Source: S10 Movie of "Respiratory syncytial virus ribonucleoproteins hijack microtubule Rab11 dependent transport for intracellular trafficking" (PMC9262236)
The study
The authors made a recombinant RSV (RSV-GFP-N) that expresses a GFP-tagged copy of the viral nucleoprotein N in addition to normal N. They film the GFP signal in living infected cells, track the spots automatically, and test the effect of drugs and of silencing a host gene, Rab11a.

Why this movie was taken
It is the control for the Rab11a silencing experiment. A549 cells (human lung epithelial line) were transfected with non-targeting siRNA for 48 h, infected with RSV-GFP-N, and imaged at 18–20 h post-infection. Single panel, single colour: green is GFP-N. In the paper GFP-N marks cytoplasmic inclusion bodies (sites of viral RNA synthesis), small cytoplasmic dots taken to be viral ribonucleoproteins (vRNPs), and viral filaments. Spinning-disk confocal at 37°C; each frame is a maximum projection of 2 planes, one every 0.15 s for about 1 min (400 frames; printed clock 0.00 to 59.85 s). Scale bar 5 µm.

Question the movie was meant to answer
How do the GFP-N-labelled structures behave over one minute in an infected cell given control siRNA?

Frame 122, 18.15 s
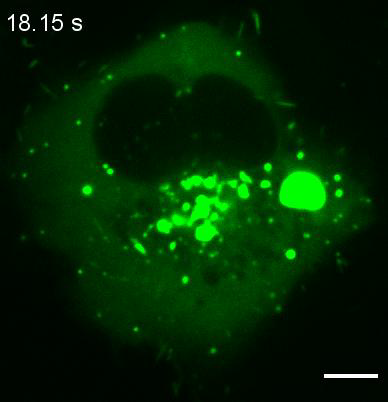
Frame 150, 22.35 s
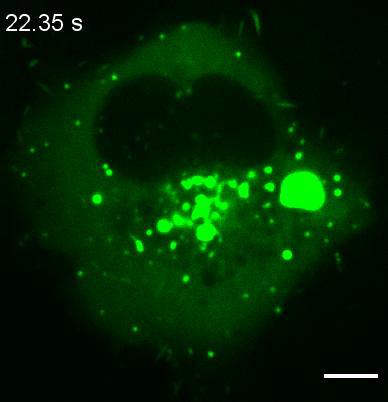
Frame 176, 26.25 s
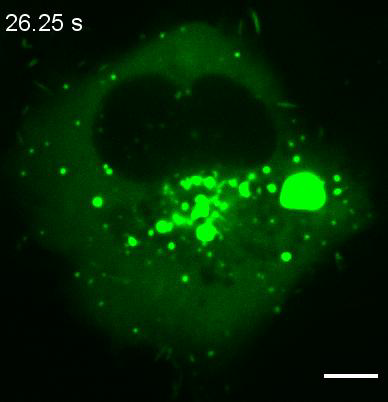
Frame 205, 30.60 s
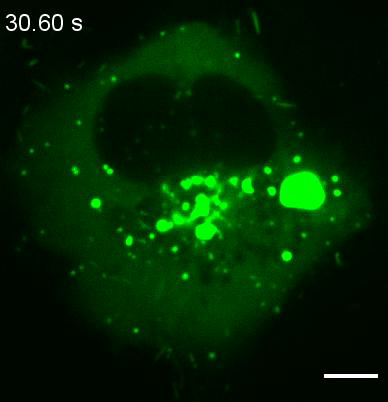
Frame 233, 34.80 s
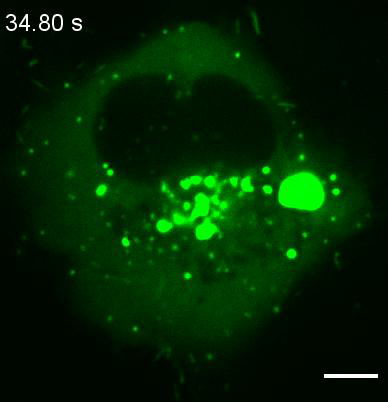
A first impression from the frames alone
An inclusion extends a thread that bends, detaches and rounds into a dot. Seen: a thin extension grows to about 1 µm, bends, separates as a short rod and becomes a dot within about 1.3 s, with no dot approaching beforehand. Inference: direct view of vRNP or N material being pulled out of an inclusion. The bend followed by rounding suggests a flexible object released from tension. No measurable shrinkage of the source, so the release is small or is a dot emerging from behind.

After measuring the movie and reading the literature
Virus particle leaves or passes an inclusion, stretched
In one event in one cell, a short glowing rod slides out from the edge of a small viral inclusion, bends, separates and looks round within about 1.3 seconds; the authors already report stretched particles moving out of inclusions, and the film cannot tell release from a particle passing behind.

What could not be tested comes first: where the particle came from, and what moved it. That needs 3D, unsaturated and multi-colour imaging; the drug and silencing comparison failed its controls.

RSV makes its RNA in cytoplasmic inclusions, and new nucleocapsids must leave them. The first reader saw a small inclusion put out a thread that bends, detaches and rounds up.

The observation holds, for one event in one cell. From frame 167 to 172 the edge advances about one pixel per frame (0.6 µm/s); at frame 174 a separate rod about 1.1 µm long is seen, and by 176-177 it is nearly a dot, which fades. Rod and dot carry similar signal, about 1,560-1,590 and 1,700 units. With 50 ms exposures, blur is too small to make this rod.

The interpretation is undecided. Rounding was read as release from tension, but one free dot in the same field, unattached at the time, stretches from about 9 to 13 pixels, bends and returns to 9 pixels a second or so earlier. It moved faster than the target rod, so blur may account for part of its length. The authors say fast particles 'appeared stretched'. Fig 6a shows elongated Rab11a signal with an RNP, which suggests, but does not show, a membrane carrier here.

Origin inside the inclusion is not shown. Source area and signal dip slightly around detachment and recover, within drift and with a clipped core. A small tip sat on the exit side well before and was reduced afterwards, so docking is plausible. On the other side, no arriving particle is seen at this inclusion and a bridge persists for several frames, which favours drawing out. S1 gives a warning: a rod runs to a large inclusion in frames 64-67 and vanishes, and a thread leaves the same side from frame 71. Thus one of the two threads seen followed a visible arrival, though their identity was not tested.

The source paper already states that particles move out of inclusions, arrows one in S1, and shows an apparent exit with a stretched rod in Fig 2a; the sentence answered a reviewer. Tracks near inclusions were removed. RNP ejection from rabies Negri bodies was filmed earlier. What remains is one clear further example, with a bend and rounding, and a caution: look at the preceding seconds and in depth before calling an exit.

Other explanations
1. Material drawn out by a motor or Rab11a carrier (about 40%). For: bridge in frames 168-173, no arrival seen beforehand, transient signal dip at detachment. Against: dip within drift and recovers; free particle shows a similar shape change (1 of 1 followed).
2. Particle crossing behind or above (part of the 55%). For: in S1 a rod reaches a large inclusion in frames 64-67, vanishes at 68, and a thread leaves the same side from 71; that is 1 of the 2 threads seen. Whether rod and thread are the same object was not tested, and they meet the edge at different points. A free dot also appears at the large inclusion's edge in frames 140-143 here. Against: no arrival seen for the target event.
3. The fading dot of frames 142-163 re-emerging (<5%): it fades about 20 px away, on the far side of a gap.
4. Blur, two-plane doubling or compression (<3%): displacement per exposure too small; smooth over about 10 frames.
5. Droplet neck breakage with recoil (<5%): source near-round above the high threshold; rod stays elongated for two frames after detachment.

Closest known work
Nearest: PMC9262236 (opened; source). Same virus and label, stretched particles and particles moving out of inclusions. Left as new: only the bend and rounding of one event.
PMC5498545 (opened; rabies): RNPs ejected from Negri bodies, then carried along microtubules; ejection persists in nocodazole. Different virus, P-mCherry label, slower imaging, punctate products.
PMC13456277 (opened by keyword only): RSV L-Rab11a interaction; returned passages did not describe exit.
PMC5601476, PMC5610308 (not opened; abstracts).
Santangelo and Bao 2007, 'Dynamics of filamentous viral RNPs prior to egress' (cited; not available): unread, so the shape change may already be described there.

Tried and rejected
First automatic scan for attached threads (14, 0, 0, 6, 5 events in S10, S6, S7, S11, S1) missed the target event; discarded. Second scan (6, 0, 0, 0, 4) caught the target only at frames 172-175 and missed the S1 thread; other main-movie hits were mostly strands or neighbouring dots by eye. The untreated DMSO control also gave 0, so no treatment comparison is claimed.
First free-dot tracking slid onto the large inclusion and crashed; redone in a fixed window.
Source shrinkage: inconclusive, clipped.
Relaxation of source aspect ratio as a sign of tension: it does go from 1.28 (172-173) to 1.18 (174-175) and 1.10 (190-199), but it wanders between about 1.1 and 1.4 throughout, so it is not used.

